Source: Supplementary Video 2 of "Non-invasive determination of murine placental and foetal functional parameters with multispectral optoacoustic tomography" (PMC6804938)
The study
The authors image living, isoflurane-anaesthetised pregnant CD-1 mice with a ring-shaped array of 512 ultrasound detectors. Laser pulses are absorbed in tissue, which emits ultrasound that is reconstructed into cross-sections of the whole abdomen. They study anatomy, blood oxygenation and dye perfusion in mother and embryos.

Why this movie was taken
It accompanies the basic in vivo imaging of a mouse at gestation day 19, with no dye mentioned. It is captioned a fly-through of reconstructed tomographic scans, but the first and last frames show much the same section, so it is probably a time series at one level; this is not stated. One panel, in grey-blue tones; brighter means stronger optoacoustic signal. Anatomical scans were made at 1064 nm, 25 pulses per second; the wavelength, frame interval and any averaging of this movie are not stated. Resolution is about 200 µm; no scale bar, clock or organ labels are visible in the frames supplied.

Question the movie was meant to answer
What movement or signal change, if any, can be seen in the cross-section, where, and with what timing?

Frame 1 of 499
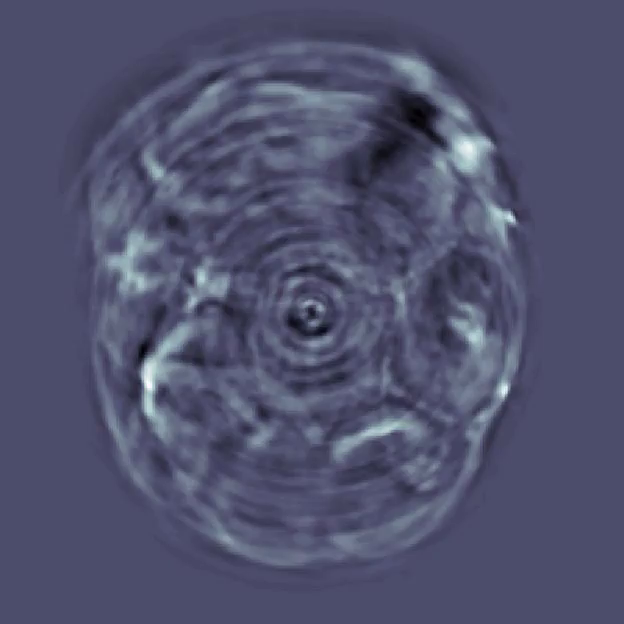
A near-term pregnant mouse is being imaged alive. At day 19 her uterine horns normally fill much of the abdomen, each foetus lying in its own sac beside a disc-shaped placenta. There, maternal blood bathes foetal capillaries in the labyrinth, exchanging oxygen and nutrients without the two circulations mixing. With no dye mentioned, haemoglobin is probably the main absorber, so strong signal most likely marks blood-rich tissue, though water and fat can contribute at 1064 nm. The recording can reveal displacement or blood-signal changes from maternal breathing, vessel pulsation, gut or uterine contraction, or foetal movement.

In this frame the body wall forms a continuous outline, with intense foci just beneath it that are probably superficial vessels. A rounded compartment lies against one flank, bounded by a thin septum and holding an irregular absorbing core; it could be a foetus in its sac, but bowel or another organ is possible. The curved, strongly absorbing bands deeper inside could be placental discs, vascular uterine wall or maternal organ margins. The concentric rings at the centre are reconstruction artefact, not anatomy, and the dark patch beside the strongest superficial focus need not be a bloodless cavity. One frame fixes a starting arrangement; it cannot yet show movement, breathing phase or foetal viability.

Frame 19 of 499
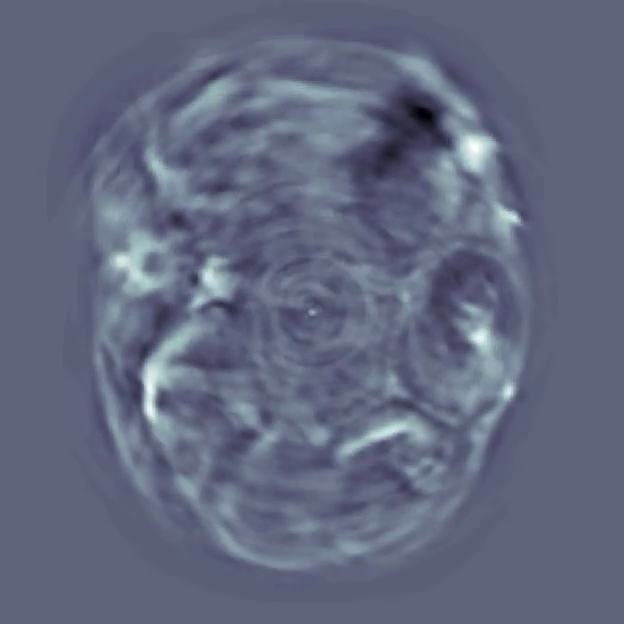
The mother's abdominal contents rest for most of this interval and then begin to shift together, most likely because a breath starts to push the diaphragm against the viscera. Through about frame 15 the organs stay within their resting positions and the deep absorbing band beside the flank compartment keeps its arch. From about frame 17 the compartment, its flank wall and the cluster on the opposite flank move the same way, by about 1% of the body's width at frame 19. The compartment's core condenses into a brighter focus and its septum blurs, while the opposite cluster opens into a ring around a weakly absorbing centre, perhaps a bowel loop or a vessel-rich wall cut at a slightly different level. The deep band is still arched at frame 19.

Because the organs also move slightly apart, the whole cross-section is probably enlarging, as an abdomen does when the diaphragm descends. Movement on both flanks argues against a single active foetus, although a uterine or gut contraction is not excluded. One onset cannot establish a rhythm. The background outside the animal brightens too, so the stronger signal need not mean more blood, and the fading central rings are artefact.

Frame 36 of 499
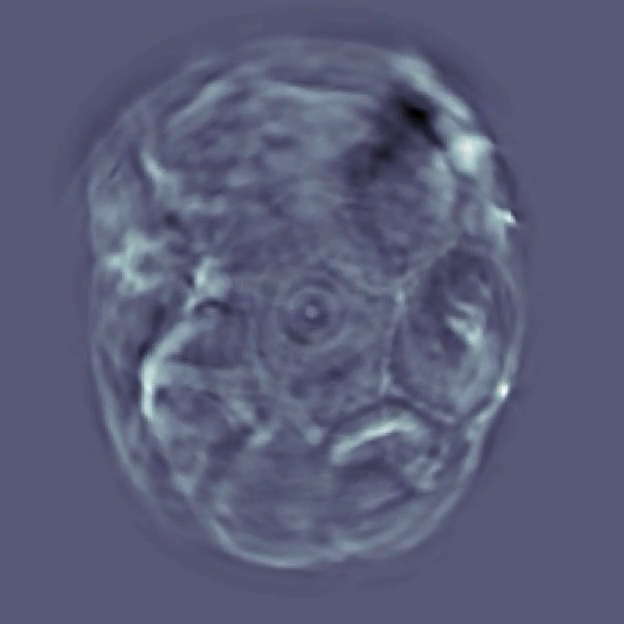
The mother's viscera complete one smooth push and recoil, most likely a single breath: the organs move out, turn at about frame 25 and are back by about frame 34 without pausing at the far point. At the peak the flank compartment has moved by about 3.4% of the body's width and the opposite body wall by less than 2%, and the upper and lower organs have spread apart. The cross-section is therefore about 4% larger in area, as expected if a descending diaphragm crowds the viscera outward. The deep absorbing band flattens from about frame 21, is nearly straight through the turn and regains its arch by 30 to 32. The opposite-flank cluster loses its ring again by 36, and the compartment's condensed core spreads into streaks beside a sharper septum.

Organs on the two flanks do not turn together: the opposite wall peaks about two to three frames after the compartment, so the push spreads unevenly through the soft contents. This return favours repeated imaging at one level over a steady fly-through. Enlargement of the whole section fits breathing better than a local gut or uterine contraction, without excluding either. The superficial focus dims as it is displaced and recovers on return, so its dimming reports position or lighting and not necessarily blood content.

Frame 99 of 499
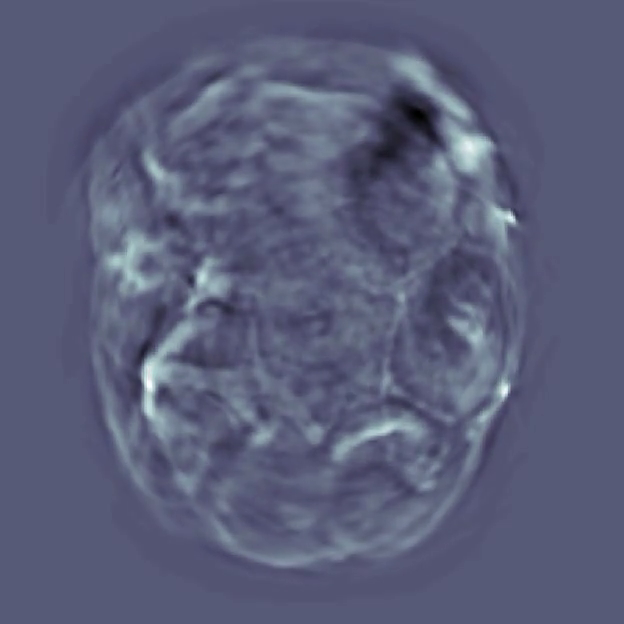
The mother's viscera finish their recoil and then rest. The organs first carry slightly past their starting position, by about 0.25% of the body's width near frame 38, and settle by about frame 45, as soft tissue can after a quick push is released. They then stay within about 0.1% of the body's width to frame 99. The deep absorbing band remains arched, the opposite-flank cluster keeps its branched form around a small weak centre, and the flank compartment retains its streaked core and thin septum. This is the resting arrangement, and it strengthens the case for repeated imaging at one level, since a steady fly-through would have carried these organs out of the section.

The long stillness suits breathing under isoflurane: anaesthetised mice typically take snatched breaths of about 200 ms separated by much longer pauses (PMC6154312). No brief excursion interrupts the rest. The compartment's core shows no separate movement that would point to an active foetus, though stillness says nothing about viability. No structure clearly gains or loses signal relative to the others, but each image is scaled to its own brightest and darkest points, so a change in blood content shared by all tissue could not be seen.

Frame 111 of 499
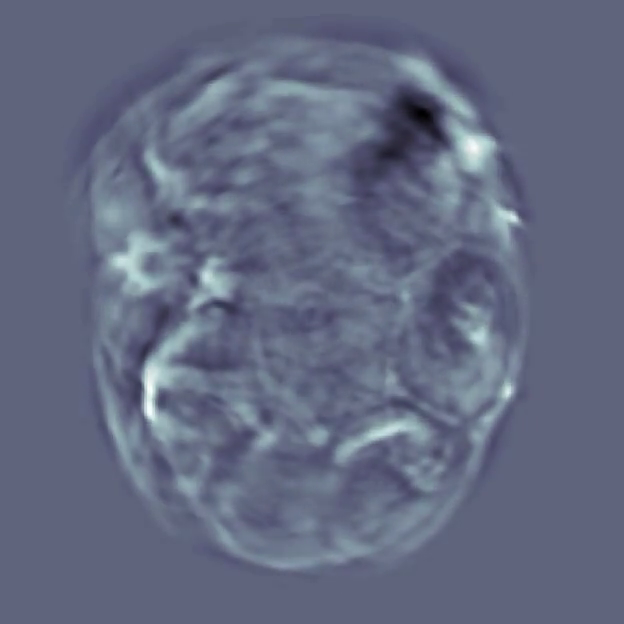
The mother's abdomen leaves its resting position as a second displacement begins. Her viscera hold still through about frame 106, start to move at 107 to 108 and by frame 111 have shifted by nearly 1% of the body's width. The flank compartment's streaked core is gathering into a brighter focus and its septum is blurred and fainter, while the deep absorbing band is still mostly arched. Both sides move the same way and the section has already widened and deepened slightly, so the foetus, if the compartment holds one, is probably being carried passively.

This abrupt onset after a long still period fits a maternal breath and repeats the early course of the displacement that began near frame 17. The two onsets are about 91 frames apart, which is one interval and not yet a rhythm; a gut or uterine contraction is still possible. Neighbouring frames seem to share several averaged acquisitions, so the septum's fading is probably partly motion smear as well as a slight slip through the section. The background outside the animal brightens too, so the paler tissue is not evidence of more blood.

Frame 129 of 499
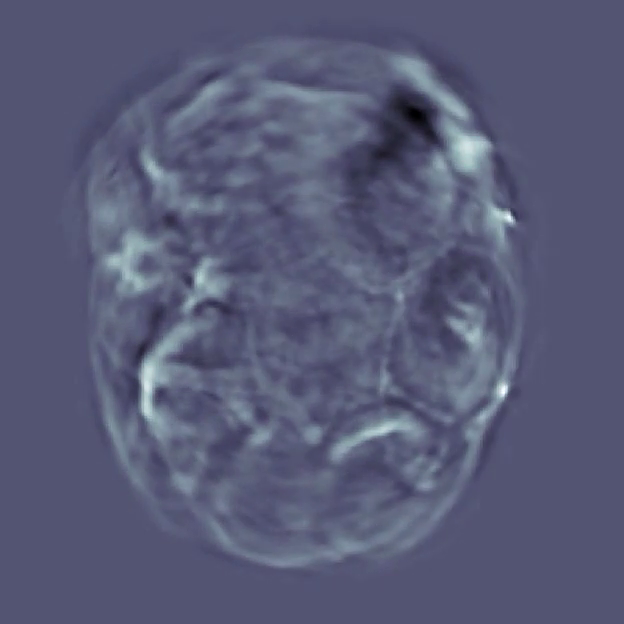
The mother's viscera complete a second full push and recoil, most likely another breath. The organs continue outward to a turn at about frame 118, where the flank compartment has moved by about 3.5% of the body's width, and are back at rest by about 127. This matches the excursion that peaked near frame 25 in size and length. The deep absorbing band flattens until it is nearly straight at about 118 to 120 and is arched again by about 126. The opposite-flank cluster moves inward as an open ring and becomes branched again by 129. The upper and lower organs spread apart as both flanks shift, enlarging the section by about 3%, which fits a diaphragm pushing the contents outward.

The septum and the thin wall of the rounded neighbour beneath the superficial focus fade while the tissue moves and sharpen together by 129, restoring the three-way junction that was visible at rest. Soft sacs pressed together would meet this way, so these could be adjoining foetal sacs, though bowel or another organ is possible.

At 129 the whole section has swung slightly past its resting position, by about 0.4% of the body's width. The compartment's core travels with its surroundings, so nothing points to an active foetus. A local gut or uterine contraction is now less likely.

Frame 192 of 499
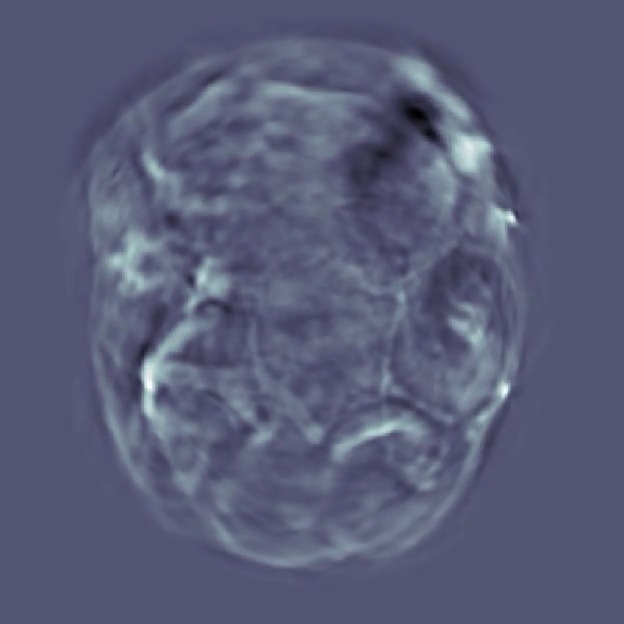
The mother's viscera settle from the second push in a small damped swing and then rest. The organs reach their furthest point past rest near frame 130, rebound by about 0.2% of the body's width near frame 137 and are steady by about 142. From there to frame 192 they stay within 0.1% of the body's width of the position they held before the push, so the displacement has left no new resting arrangement. A quick overshoot followed by decay is how a soft, elastic mass behaves when a force on it is released, and it fits passive recoil after inspiration better than a slow uterine or gut contraction.

The deep absorbing band stays arched, the opposite-flank cluster stays branched, the flank compartment keeps its streaked core and the three-way junction persists. This supports real walls between soft, pressed-together sacs, but does not show that they are foetal. Neither movement confined to a foetus nor a clear change in one structure's signal relative to the rest is evident.

No breath-like excursion occurs in these frames. If each step were one laser pulse at 25 per second, the pause would last at least 2.5 seconds, long even for an anaesthetised mouse.

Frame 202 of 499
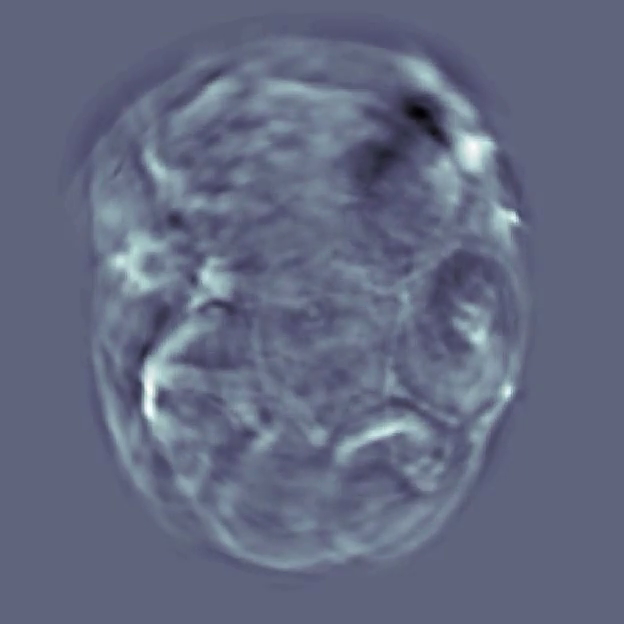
The mother's viscera rest until about frame 198, then begin to shift together, reaching about 0.8% of the body's width by frame 202, most likely as a third breath starts to push them within or through the imaging plane. The septum and three-way junction, still sharp at about frame 200, blur and fade together. The flank compartment's streaked core tightens slightly, and the adjoining body wall moves a little outward. The opposite-flank cluster opens into a clearer ring and shifts the same way, so the mother's body is probably carrying these organs passively; nothing points to a single foetus moving by itself.

The deep absorbing band stays arched, as it did at the same early stage near frames 19 and 111. This start comes about 91 frames after the last, and that start came about 91 frames after the first, so the spacing is so far nearly regular, as expected of a breathing rhythm. Two intervals are too few to exclude a slow uterine or gut rhythm. Brightening also affects the background outside the animal, so it does not indicate more blood.

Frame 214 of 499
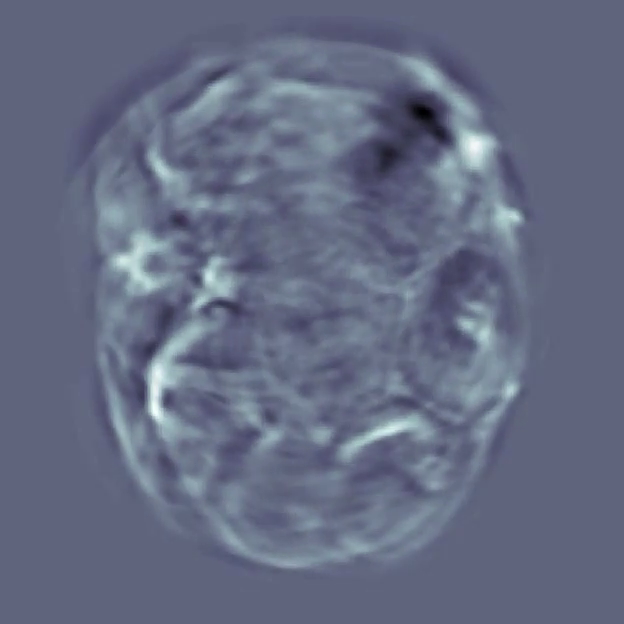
The displacement that began near frame 198 grows, turns and is already reversing, most likely as the mother's third breath reaches its peak and she starts to exhale. The deep absorbing band is still arched at frame 204 and nearly straight by about 208 to 210. The organs turn at about 209 to 210, with the flank compartment displaced by about 3.6% of the body's width, and by frame 214 nearly half of that movement has been undone. The opposite wall moves inward by only about half as much, and its curved absorbing band slides away from the upper organs. The contents therefore spread apart and the section grows by about 3% in area, while the body as a whole also shifts toward the compartment's side.

The opposite wall again turns slightly later than the compartment. The compartment's core condenses moderately and its septum stays faint through most of the movement, much as in the two earlier excursions. Similar size, course and regional order favour one repeated process, and general enlargement favours breathing over a local gut or uterine contraction. Tissue and background dim together until about frames 206 to 210 and then brighten, so this does not report a change in blood content.

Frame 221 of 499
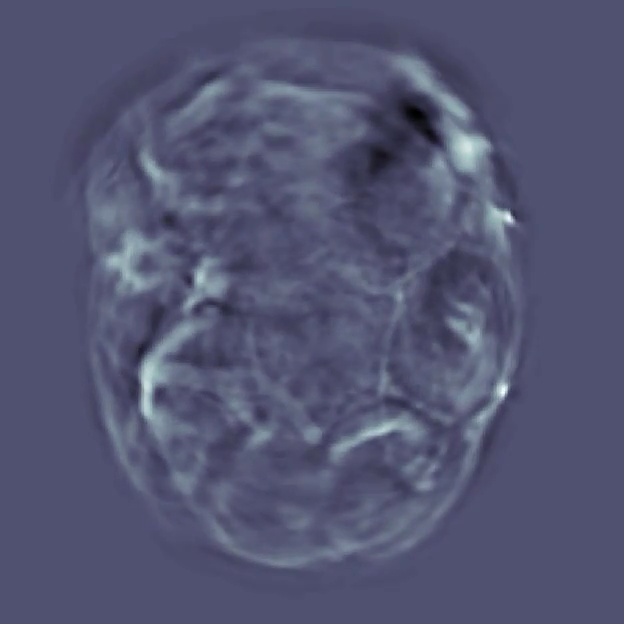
The mother's viscera finish springing back, most likely as a breath ends, her diaphragm relaxes and elastic tissue recoils. The return is continuous: a quarter of the displacement remains at frame 216, the organs cross their resting position at about 218, and by 221 they have swung past it by about 0.4% of the body's width, as after the second excursion. Both flanks travel together. The septum and three-way junction beside the flank compartment become sharp again by about 219 to 220, so these walls had been smeared by motion or had slipped out of the section, not broken or remodelled. Fine strands also emerge in the central tissue, probably thin walls or small vessels coming back into view.

The deep absorbing band is bending again, and the compartment's streaked core travels with its surroundings, giving no sign of independent foetal movement. The whole excursion took about 18 frames and stayed above half its height for about 10, close to the two before it. An abrupt return with a small overshoot favours passive recoil after a breath over a slow gut or uterine contraction, but the unstated frame interval leaves its duration unknown. Tissue and background dim together, so this does not indicate blood loss or deoxygenation.

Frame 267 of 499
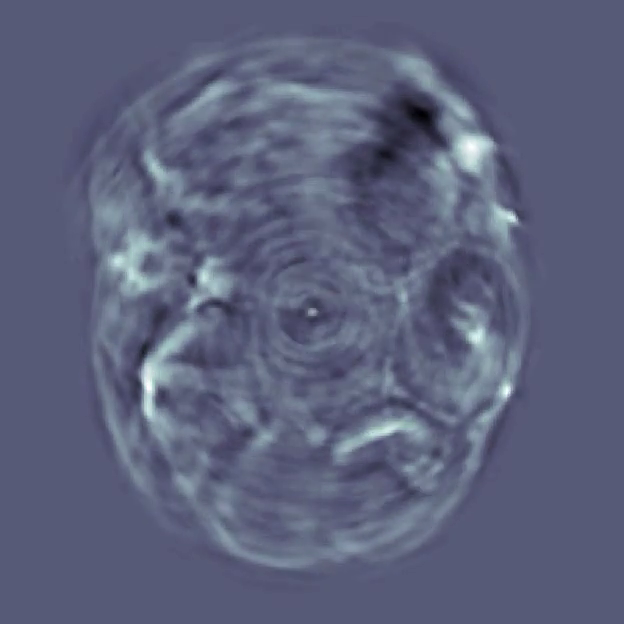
The mother's viscera settle after the third push and then rest. The overshoot decays, with a rebound of about 0.25% of the body's width near frames 228 to 229, and from about 232 to 250 the organs hold still. The septum and three-way junction remain steady and the flank compartment keeps its streaked core, so the push has left no lasting rearrangement.

At frame 251 the recording starts again: frames 251 to 267 repeat frames 1 to 17, including the strong central rings. The rings hide the fine central strands, so their disappearance implies no change in tissue or perfusion. The slight shift at frame 267, under 0.5% of the body's width, is therefore the start of the first excursion shown again and not a fourth breath, although it again shows the septum fading and one end of the core condensing as movement begins.

The mother has so far been recorded through three excursions starting about 91 to 92 frames apart. The still period up to the repeat is shorter than that spacing, so no breath is missing from it. Nothing in it suggests movement confined to a foetus.

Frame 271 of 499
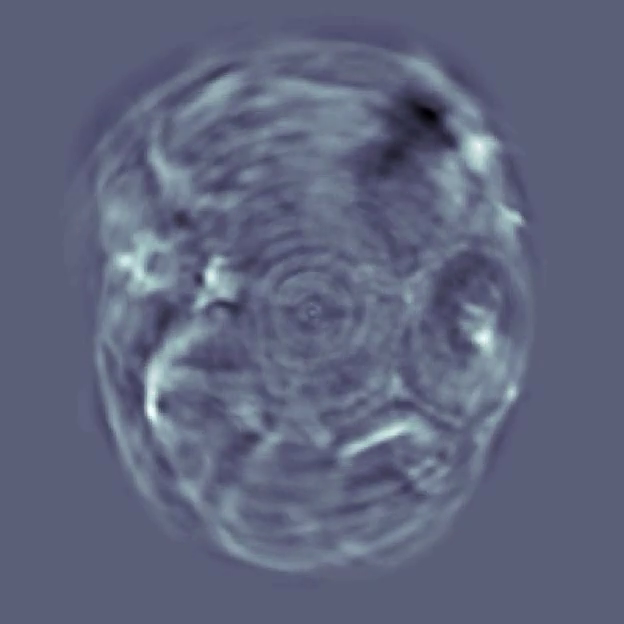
The mother's first recorded push is shown again as it grows, most likely an inspiration in which the diaphragm moves farther into the abdomen; frames 267 to 271 repeat frames 17 to 21. The viscera shift from under 0.5% to nearly 2% of the body's width. The deep absorbing band, still arched at 267 to 269, is becoming flatter by 271, although a bend remains at its end, and on the opposite side the kinked absorbing band becomes a smoother arc. The flank wall, the ringed cluster and the compartment's core all travel the same way while the section enlarges, so the mother is carrying these organs passively. The core condenses into a bright focus without moving separately from its surroundings, giving no sign of a foetus moving by itself.

If each frame were one pulse at 25 per second, this step would take about 0.16 seconds, and about five neighbouring acquisitions seem to be averaged into each frame, which would make a quick movement look more gradual. Such speed would suit a maternal inspiration better than a slow uterine contraction, but the frame interval is unstated. The superficial focus dims as it moves, so this does not show blood loss.

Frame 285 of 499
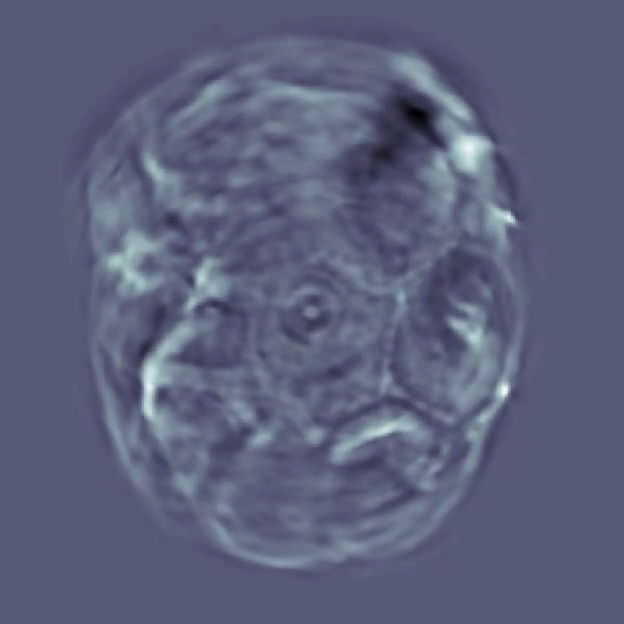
The mother's viscera reach the peak of this push and recoil to their resting arrangement, most likely as she finishes a breath; the sequence is that of frames 21 to 35 shown again. The organs turn at about frame 275 and come straight back, reaching rest at about 284 to 285, without being held at the far point. The deep absorbing band is nearly straight around the turn, bends again by about 280 and is clearly arched by 282. The flank compartment's core loosens from a bright focus into streaks from about 278, and the septum, three-way junction and rounded neighbour's wall sharpen by 283 to 285 as movement slows.

Because this is a repeat, it cannot count as further evidence for a cycle, but it shows the shape of one excursion clearly: about 17 frames long and 10 frames wide at half its height. At 25 frames per second that width would be about 0.4 seconds. Anaesthetised mice typically take snatched breaths of about 200 ms (PMC6154312), and averaging over neighbouring frames would lengthen the apparent movement, so breathing fits reasonably. The core travels with its surroundings, giving no sign of independent foetal movement.

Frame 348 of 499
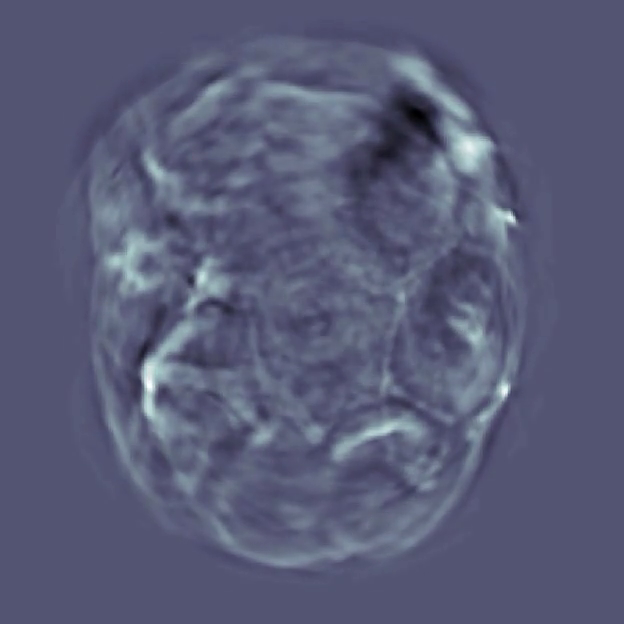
The mother's viscera overshoot very slightly, settle by about frame 295 and then rest to frame 348, repeating the quiet period from frame 35 to 98. The deep absorbing band stays arched, the septum and three-way junction stay sharp, and the flank compartment keeps its streaked core. The organs have returned to the arrangement they held before the push, as expected if soft tissue recoils elastically once the push ends.

No brief movement interrupts this rest, so the excursions are separated by true still periods that fill about four-fifths of each cycle. Short breaths with long pauses are typical of isoflurane anaesthesia in mice (PMC6154312). A contracting uterus would be expected to change shape locally and not to return the whole section to one fixed arrangement, although the movie alone cannot exclude a slow contraction elsewhere.

Thin strands in the central tissue are clearer as ring artefact weakens, supporting persistent thin walls or small vessels there. No movement confined to a foetus is evident, which says nothing about viability. Since each image is scaled to its own extremes, a signal change shared by all tissue would not show.

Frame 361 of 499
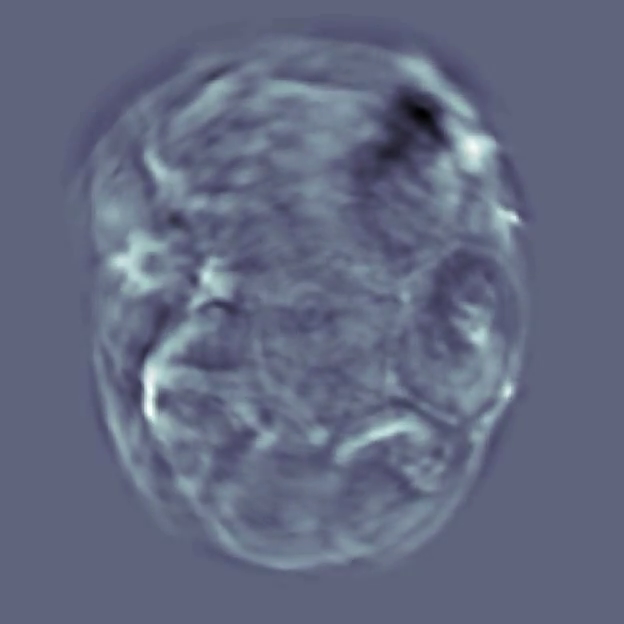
The mother's viscera stay at rest until about frame 357 and then shift together by frame 361, most likely as a breath begins to push them within or through the imaging plane; this is the onset seen at frame 111, shown again. The septum, three-way junction and rounded neighbour's wall fade together as the tissue starts to move, while the flank compartment's streaked core gathers toward a brighter focus. The opposite-flank cluster and the compartment move the same way by nearly 1% of the body's width, so the mother is probably carrying the compartment passively.

The deep absorbing band remains arched, as it is early in each excursion. The onset comes about 91 frames after the replayed one near 267. The shorter gap of about 65 frames between the onset near 202 and the one near 267 spans the point where the recording restarts and is not a breathing interval. With that gap set aside, the spacing is regular. Tissue and background brighten together as the movement starts, so the brightening does not indicate added blood.

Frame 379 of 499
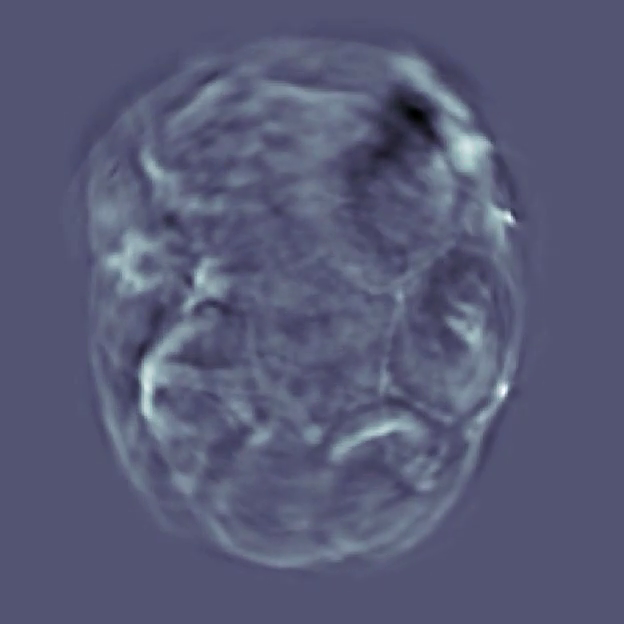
The mother's viscera complete a full push and recoil, most likely one breath; these frames show the excursion of frames 111 to 129 again. The organs move outward to a turn at about frame 368, with the flank compartment displaced by about 3.5% of the body's width, and are back at rest by about 377. By 379 they have swung past rest by about 0.4%. The deep absorbing band becomes nearly straight around 368 to 370 and is arched again by about 376, so this is as complete as the other excursions. The section enlarges by about 3% at the turn, as expected if the diaphragm crowds the organs outward.

The septum is faintly visible at the turn, when the tissue briefly stops, and is sharp again by 379. Its fading is therefore probably partly motion smear, not only slipping out of the section. The compartment's core loosens into streaks along with its surroundings, so this is shared passive motion and not an active foetus. Tissue and background dim, brighten to about frame 376 and dim again together, so the superficial focus's changing signal does not report blood content.

